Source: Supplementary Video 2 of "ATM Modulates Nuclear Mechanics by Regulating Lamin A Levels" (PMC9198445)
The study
The authors inhibit or remove the DNA damage response kinase ATM in human and mouse cells, and examine lamins, the deformability of the nucleus and migration through tight spaces in microfluidic devices.

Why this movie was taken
It is the vehicle control (0.1% DMSO) for the ATM inhibitor movie. An MDA-MB-231 human breast cancer cell in a collagen-coated device is filmed at a 1 × 5 µm² constriction. Green is NLS-GFP, a fluorescent protein with a nuclear localization sequence that marks the nucleus and also serves as a reporter of nuclear rupture. The grey background shows the device and cells. Single panel; the printed clock runs from 0 to 360 min over 37 frames, about 10 min apart. Scale bar 5 µm.

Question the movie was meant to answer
How do a control cell and its nucleus behave at a narrow constriction, and over what time?

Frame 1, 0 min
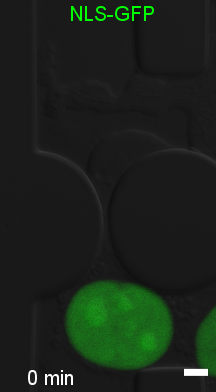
An MDA-MB-231 breast cancer cell sits at the mouth of a gap about 1 µm wide, its nucleus still on the near side. To cross, the cell must drag or push through its largest and stiffest organelle: here the nucleus is roughly 22 by 19 µm, some twenty times wider than the gap. Cytoplasm flows through such spaces easily, but the nucleus resists through its lamina, the lamin meshwork under the envelope, and its packed chromatin, while actomyosin contraction and cytoskeletal links supply the force. Because the device is only about 5 µm tall, the nucleus is probably already flattened.

NLS-GFP is imported continuously through nuclear pores, so it reports envelope integrity: a rupture would spill it into the cytoplasm, and repair with re-import would restore it. Now it is confined sharply to the nucleus, with no detectable cytoplasmic signal, so the envelope is intact. The brighter patches inside are probably nucleoli, where NLS-GFP often accumulates. The nucleus is a smooth oval, only slightly flattened where it faces the pillars, so little deformation has begun. A faint rounded cell margin lies beyond the gap; it may be this cell's leading protrusion, but could belong to a neighbour. This vehicle-treated cell sets the baseline, with ATM uninhibited.

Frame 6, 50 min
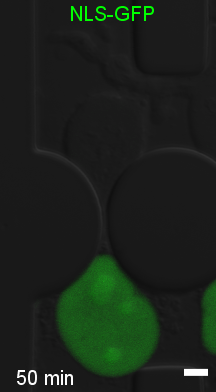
The nucleus is being moulded to the funnel but has not entered the gap. Over 50 min its front tapers to a blunt nose about 4 µm wide and gains roughly 5 µm, faster in the first 20 min than afterwards, presumably because the lamina and chromatin resist more as the passage narrows. Its rear first follows, then slips back as the nucleus lengthens to about 25 µm, so the later change is mostly deformation rather than transport.

Beyond the gap, the cell lobe extends some 8 µm and looks continuous with the throat, strengthening the view that it is this cell's front. Actomyosin there probably pulls on the nucleus, though rear contraction could also push.

NLS-GFP stays nuclear, giving no sign of rupture. From 20 to 40 min the nucleus is brighter, with the presumed nucleoli indistinct; at first it also covers less area. It may have temporarily rounded up, but a shift in focal plane could explain this too, and the bright patches are back by 50 min.

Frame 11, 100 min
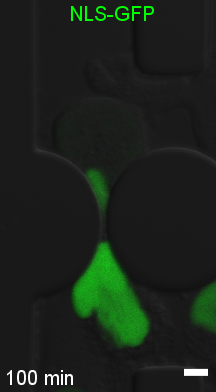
The nucleus has begun to cross, and its envelope has probably ruptured at the front. It strains at the throat until about 70 min, when faint NLS-GFP appears in the lobe beyond. By 80 min a narrow nuclear tongue, or herniation, has emerged on the far side, some 14 µm ahead of the previous tip; it then slows, gaining only 2–3 µm by 100 min. The leaked reporter confirms that the far lobe belongs to this cell. The leak peaks at 80–90 min and falls by about a third by 100 min, suggesting a small breach that is resealing while import recovers the protein; repair is not complete.

The trailing nucleus collapses to about half its projected area between 70 and 90 min and buckles into two lobes, while NLS-GFP brightens and the presumed nucleoli become indistinct. Its summed signal barely falls, so it keeps most of its reporter. Probably it thickens or loses fluid, concentrating protein and leaving excess lamina to fold, although a focal shift could contribute. Faint reporter fills the gap at 80–90 min, suggesting a thin link to the tongue, but by 100 min it is undetectable at the narrowest point, so continuity is not resolved.

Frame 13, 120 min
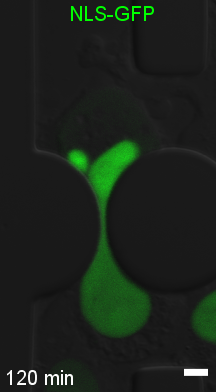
The main nucleus is now threading through the gap, and the folds in its rear have disappeared. Between 100 and 110 min its front advances about 13 µm, ending some 9 µm beyond the narrowest point, then gains another 8–10 µm by 120 min and widens into a blunt, bent lobe. The rear hardly moves at first, then advances 2–3 µm, so nuclear material is flowing forward through a continuous NLS-GFP neck, probably drawn by actomyosin and helped by pressure from behind. By 120 min about half of the reporter lies beyond the gap.

The earlier tongue is now a bleb beside the main nuclear front rather than the front itself. It moves aside, rounds to about 4 µm and brightens, implying a membrane able to hold imported protein. It still lies almost against the main front, so whether the two remain joined, and whether it holds DNA, cannot be judged.

The trailing part smooths into a dimmer teardrop, probably unfolding and diluting its protein. The front is brighter, perhaps because it is chromatin-poor or thicker. Faint reporter persists in the cytoplasm, so earlier leakage has not fully cleared.

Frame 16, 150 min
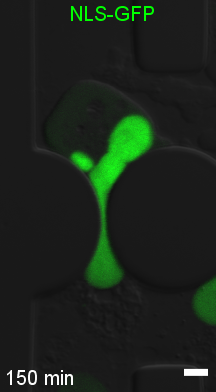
The nucleus is now transferring most of its bulk through the gap, and its envelope probably leaks a second time as it does. Its rear advances about 5 µm in the first 10 min, then 2–3 µm per 10 min, and the trailing part narrows from about 15 to 8 µm across. The front gains only 5–6 µm overall, so incoming nuclear material mainly fills and widens the far lobe. By 150 min its tip has rounded to roughly 9 µm ahead of a shallow waist, as expected if lamina and chromatin relax once released. Pulling by actomyosin remains likely; granular cytoplasm, probably this cell's, lies behind the nucleus, so rear contraction could also push.

Reporter in the far cytoplasm roughly doubles between 120 and 130 min, peaks by 140 min and remains raised at 150 min. It fills the whole lobe around dark, organelle-like vacuoles, so it is released protein rather than glow from the nucleus. A fresh rupture, or reopening of the first, fits this surge in transfer, although a change in focus could exaggerate it.

Nuclear NLS-GFP also brightens, most strongly in the front, through concentration by water loss, continued import or thickening. The small bleb elongates yet keeps its bright signal, so its membrane still retains protein.

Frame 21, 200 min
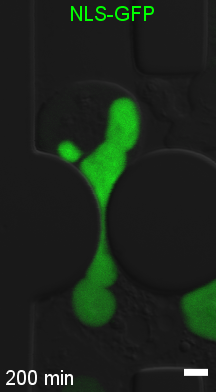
The nucleus reverses part of its transit and is now stretched across the gap. Its rear advances another 2–3 µm by 160 min, then slips back about 10 µm by 200 min, fastest after 180 min, while its front gains about 4 µm; the nucleus lengthens from about 36 to 48 µm. The 150 min transfer was therefore not a commitment to cross.

The retreating part swells into a waisted, roughly 9 µm lobe, so nuclear material has probably flowed back. Granular cytoplasm behind it, compact at 160 min, spreads outward by 190–200 min, suggesting that this cell's rear is regaining grip and pulling against its front. Elastic recoil or pressure from the confined far lobe could also contribute.

Reporter in the far cytoplasm falls steeply from 150 min and is near background by 180 min, consistent with the envelope resealing after its second leak and with re-import. Nuclear NLS-GFP dims per unit area after 160 min while its summed signal does not fall, so spreading or thinning of the nucleus explains this better than bleaching or loss. The bleb stays bright and points toward the nucleus, making a thin tether possible but unproven.

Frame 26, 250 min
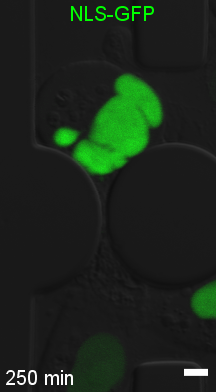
The nucleus completes its crossing in a rapid final slip after a stalled phase. From 200 to 230 min its front retreats about 4 µm while the far cell lobe shrinks, and its rear creeps forward only about 2 µm. NLS-GFP brightens in the shortened front, probably through compaction or thickening. By 240 min the rear has moved about 10 µm and the trailing part has emptied into a thin stalk; by 250 min it has moved nearly 20 µm more and is clear of the gap. The front advances only about 9 µm over these 20 min, so the nucleus shortens as it gathers on the far side.

The granular cytoplasm behind gathers into a clump by 240 min as the far lobe re-expands, so the rear probably lost its grip and contracted, adding push to pull from the front. The retreat at 200 min was therefore transient.

The nucleus arrives folded into lobes with deep creases, as expected if its lamina has excess area and has not yet relaxed. Neither the front dimming after 230 min nor the slip brings an obvious cytoplasmic burst of reporter, so no large new rupture is evident. The bleb remains bright and close beside the nucleus, drawn to a point toward it by 250 min, as expected if a narrow link remains.

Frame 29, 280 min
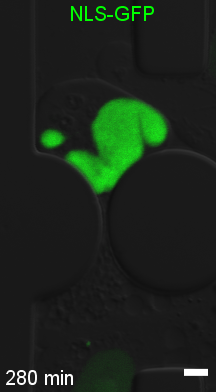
The nucleus stays just beyond the gap but is drawn back against its exit: it has crossed, while the cell has not finished. Its front retreats about 3 µm by 260 min and about 2 µm more by 280 min. Its rear dips about 4 µm toward the throat in all, mostly after 260 min, and narrows from a broad base into a V-shaped wedge between the pillars. The far cell margin retreats by a similar amount, while granular cytoplasm behind the gap spreads out, so the cell's tail has probably regained grip and is pulling against its front. This resembles the pull-back at 200 min, but smaller.

The nucleus keeps a deep fold and side lobe even as the smaller rear creases merge, so its lamina has not recovered its original shape 30 min after release. Persistent squeezing in the small far lobe may hold the folds in place.

NLS-GFP remains nuclear with no cytoplasmic burst, so no new large rupture is evident. The bleb shifts about 3 µm away, and a faint NLS-GFP thread runs from its pointed end to the main nucleus from 260 min onward. The bleb is therefore a herniation still tethered by a very thin stalk, although whether protein or chromatin passes along it is unknown. The origin of a tiny reporter-positive speck behind the gap is unclear.

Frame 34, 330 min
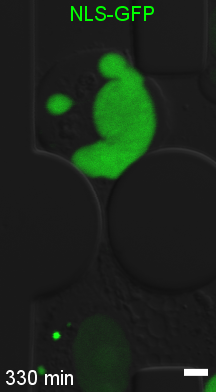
The cell's tail contracts but does not come through, while the freed nucleus unfolds and moves off the throat. Until 310 min the nucleus keeps its folds, and its rear advances only 1–2 µm. The granular cytoplasm behind then gathers by 310 min into a compact clump with a sharp edge, so the tail probably let go and contracted. By 320–330 min this vacuole-rich cytoplasm reaches out again from the throat in a new direction, so the cell still spans the gap.

After the clump forms, the far cell margin expands and the nuclear front surges: the side lobe swings forward, carrying the tip about 9 µm beyond its 280 min position, while the rear gains about 3 µm in all. The broadening rear arm and shallower creases suggest that extra lobe space lets the lamina unfold, though a kinked front lobe remains. NLS-GFP dims and evens out while its summed signal holds steady, as expected from spreading or thinning rather than loss, with no obvious cytoplasmic leak. The bleb moves forward with the nucleus, some 4 µm from it by 330 min, and the faint thread still joins its pointed end to the nuclear side, so the link stretches without visibly breaking.

A dimmer neighbouring nucleus approaches from behind; the reporter-positive specks lie beside it, so they probably belong to that cell or debris.

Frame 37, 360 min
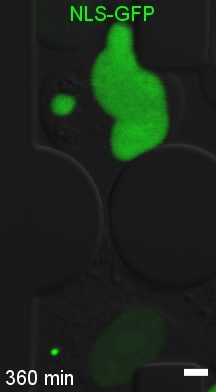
The crossed nucleus keeps unfolding as it leaves the throat, then deforms again to fit the space ahead. By 340 min its trailing arm withdraws from one pillar and shortens, and its rear ends about 4 µm farther from the gap. The deep crease opens to a shallow notch, consistent with the lamina spreading, yet the original smooth oval has not returned 110 min after release. The cell itself has not finished: vacuole-rich cytoplasm, probably its tail, still fills the funnel behind the gap, bounded by the edge of the neighbour behind.

The kinked front lobe swings across and by 360 min straightens into a finger about 5 µm wide, some 5 µm farther forward. A dim rounded neighbour appears ahead, so this lobe is probably being moulded between that cell and the device corner.

NLS-GFP stays nuclear without an obvious leak, so the envelope holds. The bleb slips rearward, then returns, while the nucleus advances, so it has some freedom to drift. A thread is still visible at its end facing the nucleus at 350–360 min, though too faint to follow throughout at 340 and 360 min. The bleb remains bright and probably tethered, a lasting mark of transit. The neighbour behind tilts and shifts sideways more than it approaches.

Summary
To cross, this cell must deform its nucleus, which resists through its lamina and chromatin, while actomyosin probably pulls from the front and contracts the tail. The intact oval nucleus at 0 min tapers into the funnel by 50 min. Around 70 min, NLS-GFP appears faintly in the far cytoplasm, indicating a small envelope rupture; a tongue lies beyond the gap by 80 min. The trailing nucleus shrinks in projection and buckles, then the main body threads through at 110–120 min, leaving the tongue as a side bleb. Cytoplasmic reporter partly fades by 110 min, roughly doubles again at 130–140 min, suggesting a second leak, and nears background by 180 min, consistent with resealing and re-import. Transit is not steady: the rear advances until 160 min, slips back about 10 µm by 200 min, then clears the gap at 240–250 min as the tail gathers. Probably renewed tail tension then draws the nucleus against the exit until about 280 min. The tail gathers again at 310 min and the nucleus unfolds and moves off, but it remains elongated and lobed at 360 min, with cell cytoplasm probably still behind the gap.

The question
The movie answers this clearly for one cell, but only partly for control cells in general. The main nucleus takes about 140 min from first emergence (110 min) to clearance (250 min), or about 170 min from the tongue at 80 min; the whole cell has not cleared by 360 min. The 0, 100, 150, 200, 280 and 360 min frames show the intact start, herniation with weak leakage, transfer with renewed leakage, stretching across the gap, folded arrival and incomplete shape recovery. Two rises in cytoplasmic reporter support limited, repeated rupture; fading after each supports repair without proving it. In other confined cells NLS-GFP likewise spills at rupture and is gradually re-imported on repair (PMC5896979). Forces, lamins and DNA damage are not measured. The movie legend confirms 0.1% DMSO. In the single ATM inhibitor example the nucleus takes about 70 min from emergence to clearance without obvious leakage, but one cell of each kind cannot establish the effect.

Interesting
First, the bleb keeps bright NLS-GFP from 110 to 360 min, and a faint thread joins it to the main nucleus once they move apart after 250 min. It is therefore probably a persistent tethered herniation rather than a free micronucleus. Micronucleus-like buds on thin chromatin stalks, lacking lamin B1, are known in other cells (PMC3206950). Persistence is certain and the tether is likely; chromatin content and exchange are unknown. DNA and lamin labels, three-dimensional imaging and photobleaching would test them.

Second, nuclear reversals coincide with tail spreading at about 200 and 280 min, and forward movements with or after tail gathering at 240 and 310 min. Tail adhesion may therefore gate passage. The timing is fairly clear, but causation is a guess; traction imaging, adhesion markers and local laser cutting of the tail would test it.

Third, the nucleus buckles and brightens as it herniates, and the presumed nucleoli are still indistinct at 360 min. Its summed reporter hardly falls as its area halves, so thickening or water loss fits better than massive leakage, while rupture or compression could reorganise nucleoli; nucleoli do fuse and split in MDA-MB-231 cells under confinement (PMC11574006). Confidence is low because thickness, focus and reporter level also matter. Volumetric imaging with an inert nuclear reference and a nucleolar marker would separate these.

